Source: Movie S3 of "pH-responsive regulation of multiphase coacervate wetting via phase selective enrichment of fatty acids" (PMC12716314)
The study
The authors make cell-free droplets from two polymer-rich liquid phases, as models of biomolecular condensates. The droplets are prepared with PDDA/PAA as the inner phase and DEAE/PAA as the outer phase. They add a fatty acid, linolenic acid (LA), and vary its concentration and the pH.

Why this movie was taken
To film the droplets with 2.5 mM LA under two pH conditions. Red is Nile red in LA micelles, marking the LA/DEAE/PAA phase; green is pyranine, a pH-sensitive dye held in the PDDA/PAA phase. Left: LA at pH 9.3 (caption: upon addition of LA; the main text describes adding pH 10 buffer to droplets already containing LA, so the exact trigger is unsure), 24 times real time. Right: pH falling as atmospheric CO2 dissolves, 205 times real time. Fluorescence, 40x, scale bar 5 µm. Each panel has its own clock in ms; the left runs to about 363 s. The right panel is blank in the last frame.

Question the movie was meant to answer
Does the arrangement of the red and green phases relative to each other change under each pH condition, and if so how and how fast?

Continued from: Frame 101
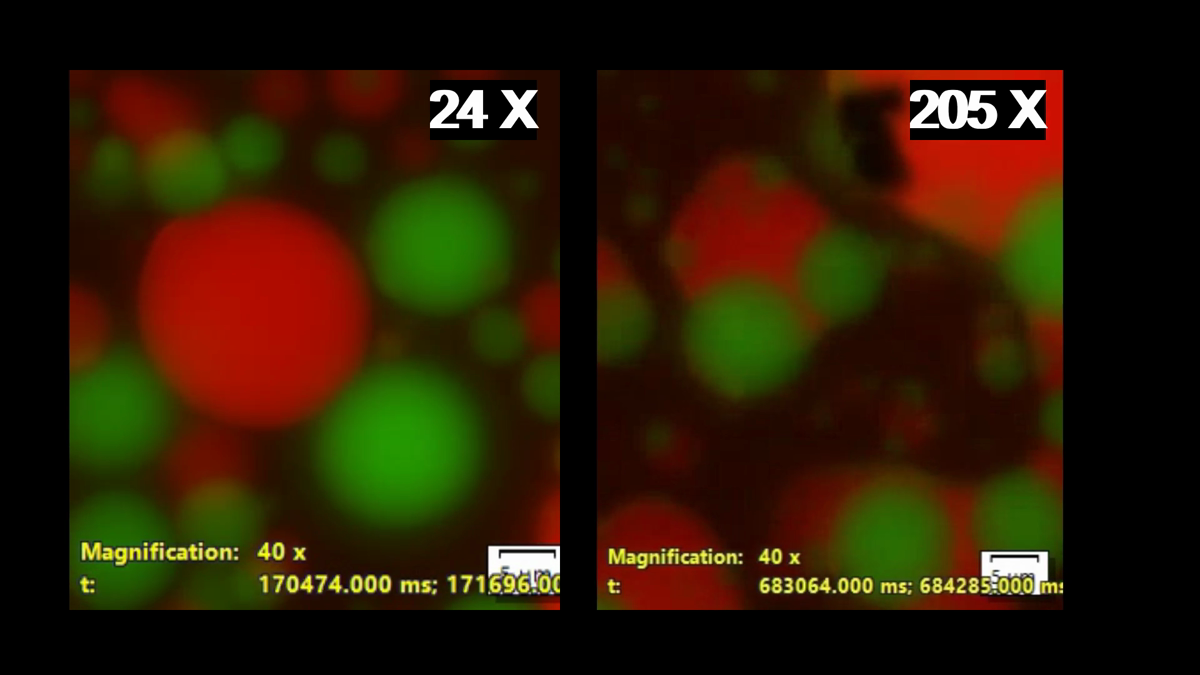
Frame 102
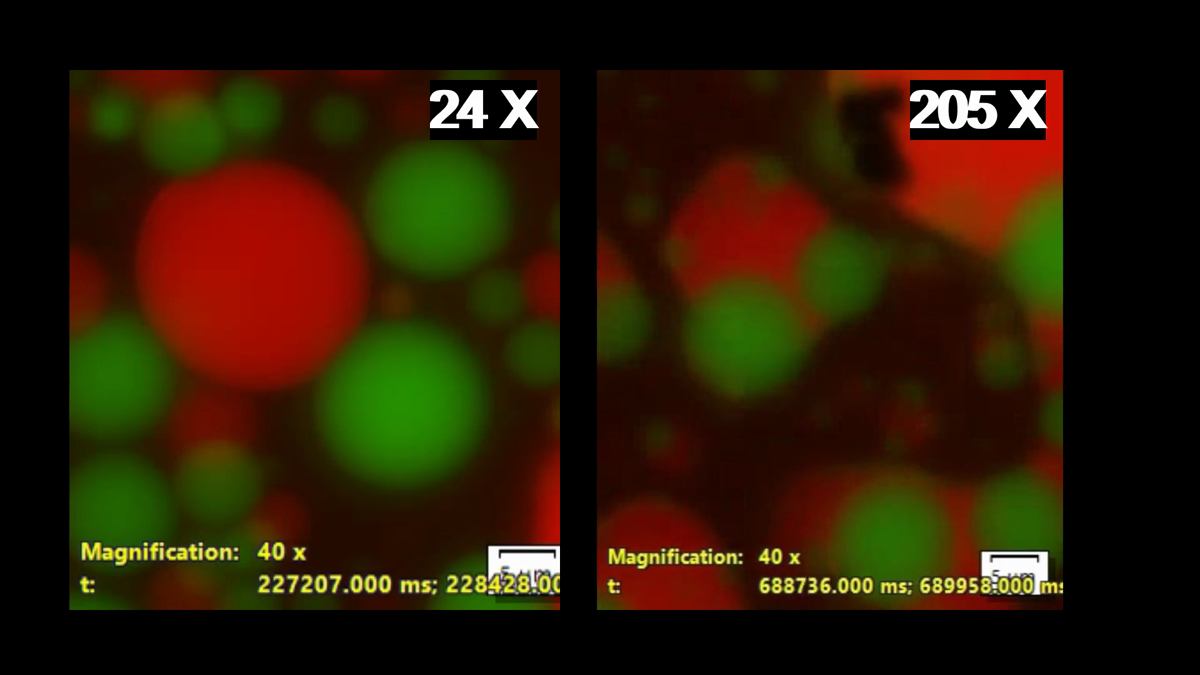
At pH 9.3, LA/DEAE/PAA and PDDA/PAA are still separate liquids at 227 s, although the clock jumps from 170 s and the time between is not shown. The large LA droplet keeps its size, its rounded outline and the slightly flattened side facing a small PDDA/PAA neighbour. The whole group has shifted by about 3 µm, yet the spacing from the LA droplet to the two large PDDA/PAA droplets has changed by less than half a micrometre, which points to flow or stage movement rather than attraction between phases. No wetting bridge or re-entered core is present after the jump. More than two minutes after the core was expelled, separation therefore looks like the preferred arrangement at this pH, probably because LA–PDDA contact remains costlier than contact with solution. Faint overlap of the two labels in small droplets could come from different depths.

In the acidifying sample, only about 6 s pass, to 689 s, and the partly engulfed cluster and its Nile red bridge are unchanged. This is too short to tell whether wetting has stalled.

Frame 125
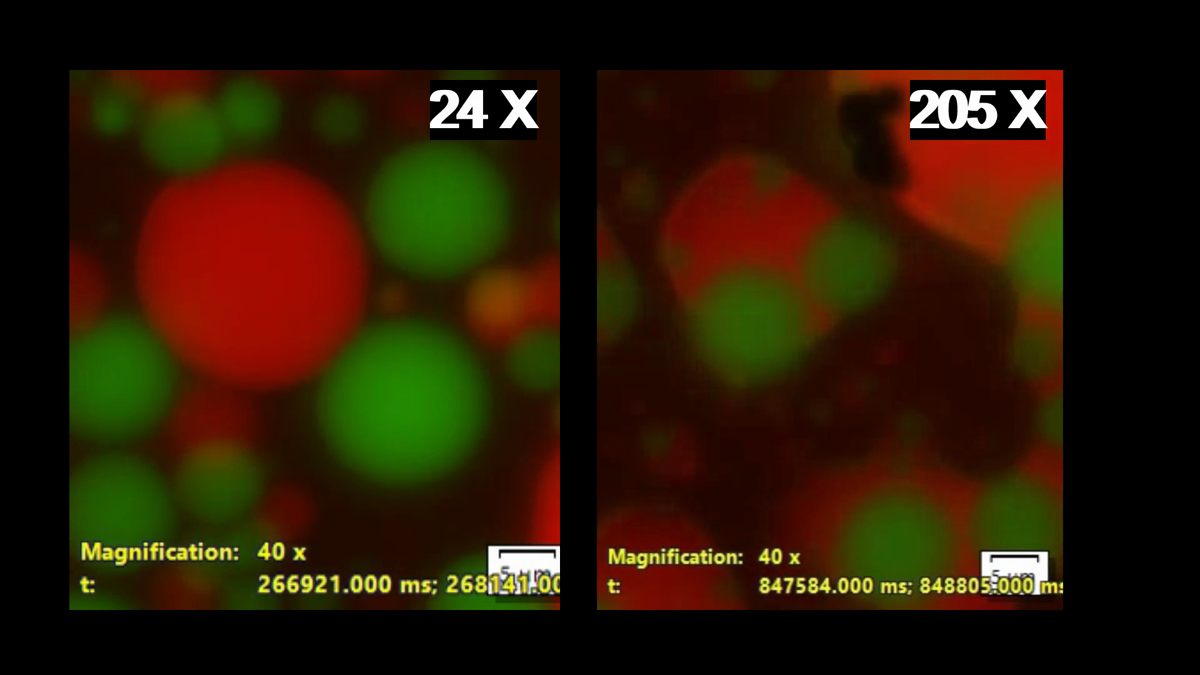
In the acidifying sample, LA/DEAE/PAA engulfs PDDA/PAA further, so the earlier pause did not last. Between 689 and 848 s the central LA droplet broadens and its outline becomes smoother, while its two large PDDA/PAA partners sit deeper in its side with Nile red filling the space between them. The outer faces of both remain without a clear LA shell, so engulfment is still partial. A second site now shows the same process: the large LA body spreads across the solution-facing side of the big PDDA/PAA droplet at the field edge, placing a Nile red layer between it and the dark solution and taking a small neighbour into its margin. Wetting is therefore not peculiar to one cluster. Small PDDA/PAA droplets at the central LA margin now lie within its outline, perhaps being taken in, though they could sit above or below it. Pyranine dims at its earlier slow pace, which bleaching could explain.

At pH 9.3, the main droplets stay separate to 267 s. Nile red first tints two small PDDA/PAA droplets and the gap between them, then becomes bright over one and clears from the other. An LA droplet drifting at another depth explains this better than renewed wrapping.

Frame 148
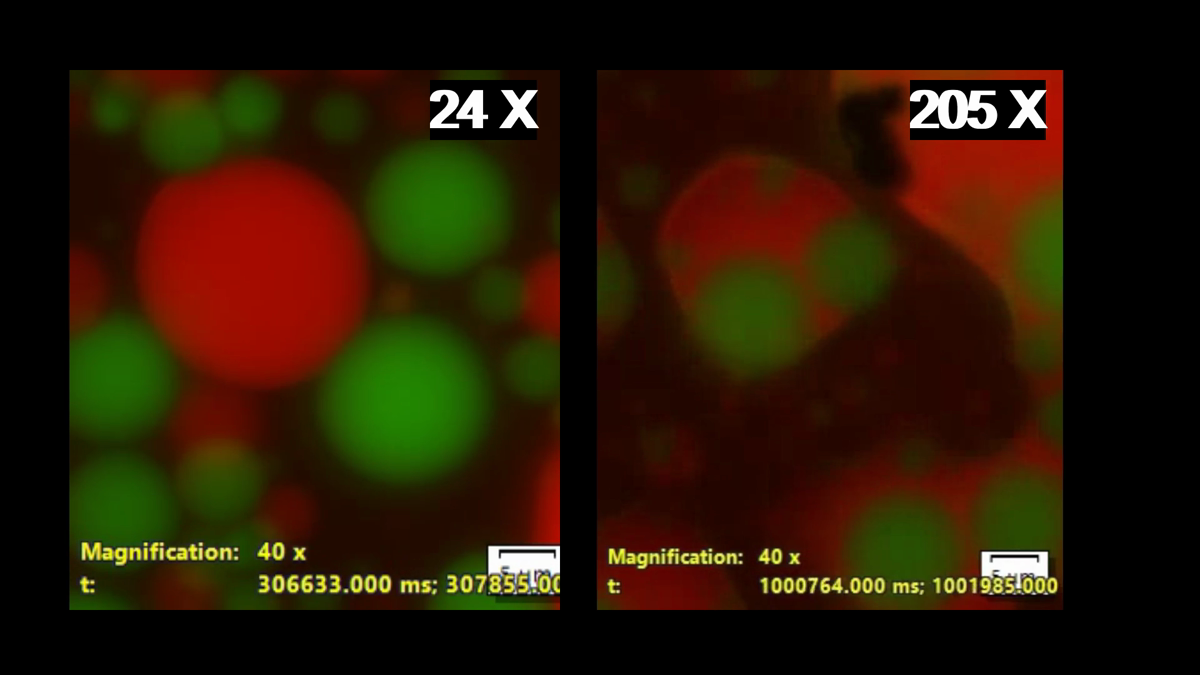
In the acidifying sample, LA/DEAE/PAA keeps closing around PDDA/PAA, but slowly. Between 848 and 1001 s the central LA droplet extends further along the flank of the upper of its two large PDDA/PAA partners. Nile red fills the space between them, so their outer faces now sit almost flush with one smooth, shared outline. Surface tension is probably pulling the three bodies toward a single compact drop as falling pH makes LA–PDDA contact cheaper. No clear LA layer covers those outer faces yet, so engulfment remains partial there. At the field edge wrapping is ahead: a continuous LA layer, a few micrometres thick at its widest, now covers the visible solution-facing side of the big PDDA/PAA droplet. The lower PDDA/PAA pair also lies more evenly within Nile red, although out-of-focus LA could add to this. Pyranine falls by only about a tenth, giving no independent sign of further acidification.

At pH 9.3, the main droplets stay separate to 307 s. The small LA droplet that overlapped a PDDA/PAA droplet slides off by about 284 s, leaving the PDDA/PAA droplet without Nile red. This supports overlap in depth and argues against renewed wrapping.

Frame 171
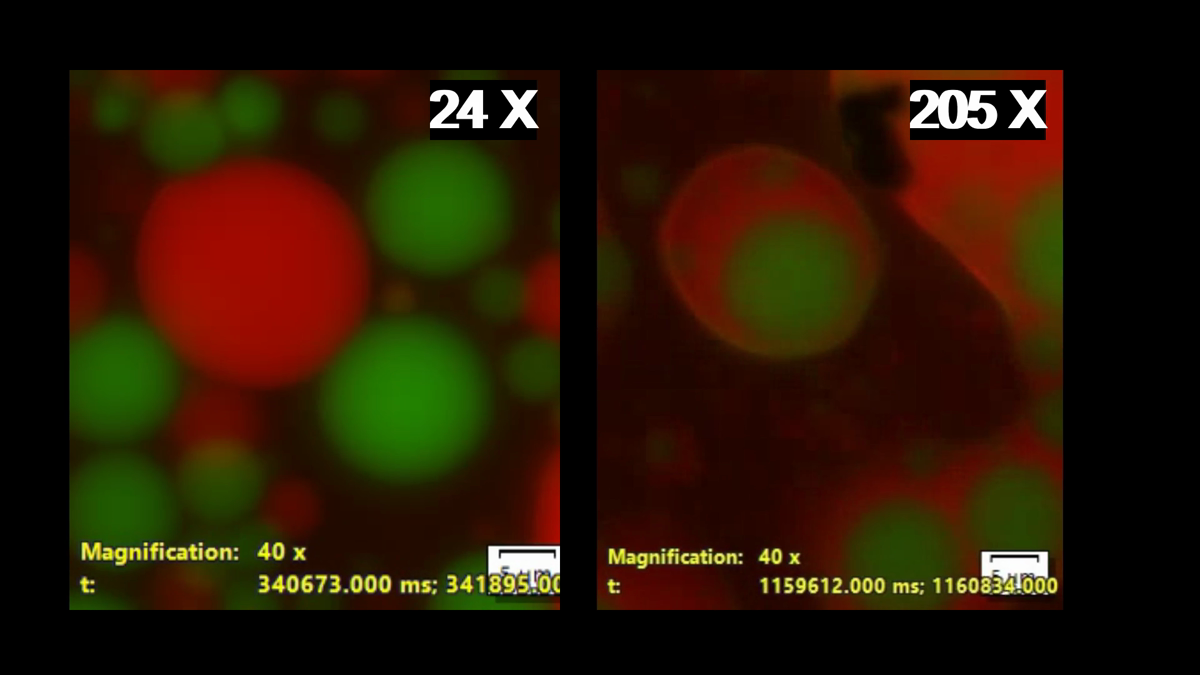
In the acidifying sample, LA/DEAE/PAA now appears to engulf PDDA/PAA, restoring a core-in-shell droplet. Just after 1001 s the two large PDDA/PAA partners coalesce inside the cluster: a neck joins them at 1006 s and they are one body by 1018 s. The merged body is oval at first and round by about 1057 s, and its size roughly matches their combined volume. The shared contact with LA probably held them together until the film between them drained and broke. As the core rounds, surface tension pulls the LA droplet into one smooth outline. From about 1075 s a thin, dim layer appears around the core's outer face, thickening slightly by 1160 s as the core moves inward. Fusion is thus fast and wrapping slower, as expected if falling pH makes LA–PDDA contact progressively cheaper, although one focal plane cannot prove full closure. The LA layer over the PDDA/PAA droplet at the field edge also brightens and extends, so wrapping advances at both sites. Small PDDA/PAA droplets remain unfused near the LA margin.

At pH 9.3, the phases stay separate and essentially unchanged to 341 s, so the two conditions now show opposite arrangements.

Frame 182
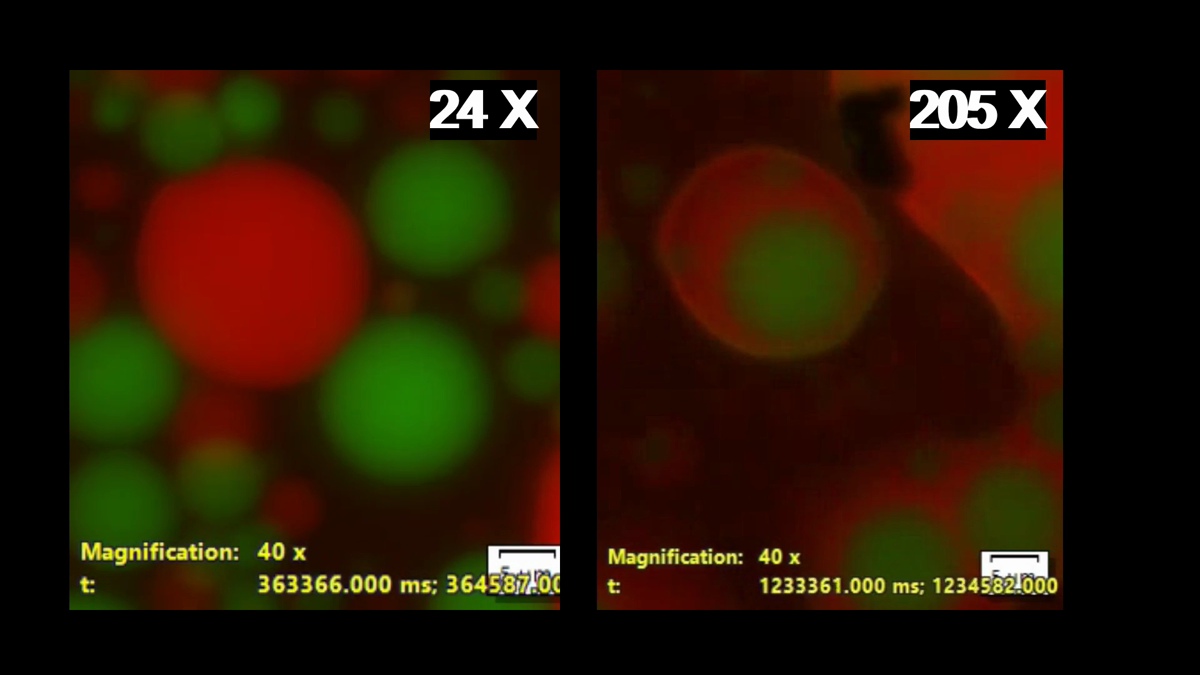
In the acidifying sample, the LA/DEAE/PAA droplet keeps its PDDA/PAA core for another 74 s, to 1233 s, and wrapping still creeps forward. The core stays round and off-centre, but the layer over one part of its outer face grows by a little under 1 µm and its Nile red rises while its pyranine falls. Because Nile red is fading elsewhere, this rise supports reading the layer as LA rather than blur from the core. Once a core is fully wrapped, its position barely alters interfacial energy, so nothing need pull it to the middle. Small PDDA/PAA droplets at the LA margin still have not fused with it, so coarsening continues slowly, if at all. Pyranine dims slightly, giving no clear sign of further acidification.

The layer still carries both labels, and a similar rim follows the droplet's outline away from the core, so pyranine at the surface or out-of-focus light may contribute. Elsewhere around the core the layer is unchanged and thin, so full closure remains unproven.

At pH 9.3, the phases stay separate to 363 s, and only a small, faint LA droplet drifts into focus.

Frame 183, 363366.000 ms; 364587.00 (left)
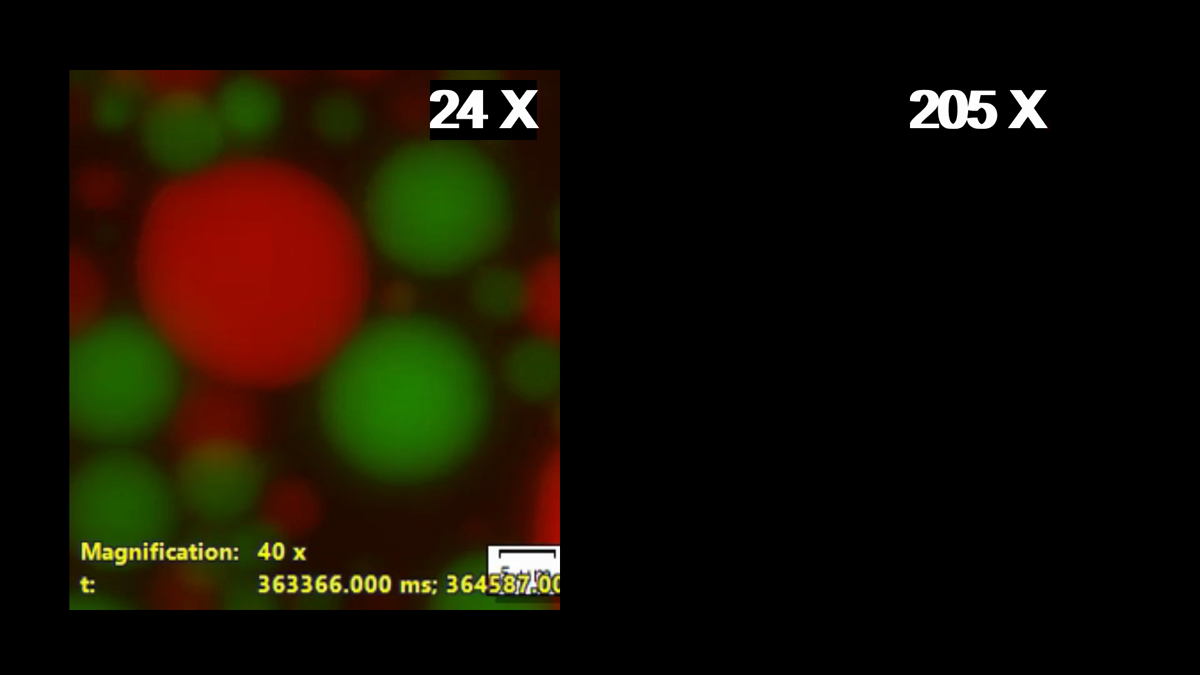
Neither sample gives new evidence here. The acidifying recording has ended, so its blank panel does not mean the droplets dissolved, and the pH 9.3 clock stays at 363 s, so its unchanged droplets do not extend the period of observed stability.

Taken together, the movie shows the two phases rearranging in opposite directions. At pH 9.3, a core-in-shell droplet loses its interior space by 63 s, expels its PDDA/PAA core between about 68 and 74 s, and is still separated at 363 s, with 170-227 s not shown. As CO2 dissolves, side-by-side droplets begin wetting within about 7-8 minutes, and LA/DEAE/PAA largely surrounds a fused PDDA/PAA core by about 19 minutes, though full closure is unproven. It also covers the exposed side of a second large PDDA/PAA droplet at the field edge. Expulsion is probably quick because a trapped shell fails suddenly, and engulfment slow because acidification paces it. The charge-based change in interfacial tension remains inferred, pyranine dims alike in both samples and so does not report the pH fall, and expulsion rests on one large droplet.

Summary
These cell-free droplets hold two immiscible polymer liquids, LA/DEAE/PAA and PDDA/PAA, whose arrangement depends on the balance of interfacial tensions. pH probably shifts that balance by changing the charge on linolenic acid and DEAE, though the movie measures neither charge nor tension. Pyranine does not report the pH fall here: at equal clock times it dims alike in both samples (to about two-thirds by 341 s), as bleaching would.

At pH 9.3, one large LA/DEAE/PAA shell holds PDDA/PAA and a weakly labelled, vacuole-like space until about 57 s. That space is lost by 63 s, the droplet shrinking from about 26 to 22 µm; the core moves off-centre by 68 s and is outside by 74 s. The LA droplet is nearly round by 85 s, and the phases are still separate at 363 s (170-227 s is not shown).

As CO2 dissolves, LA–PDDA contacts change little until about 350 s, while droplets of the same phase fuse. LA/DEAE/PAA spreads further over PDDA/PAA by 496 s, merges with a small LA neighbour by 536 s, bridges two large PDDA/PAA droplets by 655 s and embeds them deeply by 1001 s. These fuse by 1018 s, and the rounded core appears largely surrounded by about 1160 s, its outer layer still growing slightly to 1233 s. At the field edge, a second LA body covers the exposed side of another large PDDA/PAA droplet by 1001 s.

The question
Yes, the arrangement changes in opposite directions, but the movie answers only partly. At pH 9.3 the answer is clear for one large droplet: a core-in-shell structure (0.3 s) becomes off-centre (68 s), then expels its core within 6 s, and the phases are apart whenever filmed afterwards (159, 307 and 363 s). Under acidification, separate neighbours (2 and 292 s) become partly engulfed (655 and 1001 s), then largely engulfed by about 19 minutes, with a second site supporting it. Full closure is unproven in one focal plane. Expulsion rests on one droplet, pH is not measured, and the imprecise trigger time means the left clock may not give the true delay.

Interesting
1. The shell loses its dilute interior before expelling its core. A burst vacuole may have released a trapped arrangement. The collapse is clear; its causal role is a guess. Fast three-dimensional imaging with a solution-phase dye, comparing vacuolated and solid shells, would test it.

2. Two large PDDA/PAA droplets fuse only after LA/DEAE/PAA bridges them, so the wetting phase may promote coalescence by pulling them together. I am fairly confident of the order, but not the cause, since smaller PDDA/PAA droplets fuse earlier (116-127 and 252-258 s) before any such bridge. Fusion times for PDDA/PAA pairs with and without an LA bridge, at matched pH, would test it.

3. Late in acidification, LA/DEAE/PAA beside the curved dark area advances over a large PDDA/PAA droplet and appears more extended around the lower pair. The advance over the large droplet is clear; whether spreading on the glass or merging of LA bodies adds to it is a guess. Confocal stacks on differently coated glass, with a constant-pH control, would separate these.

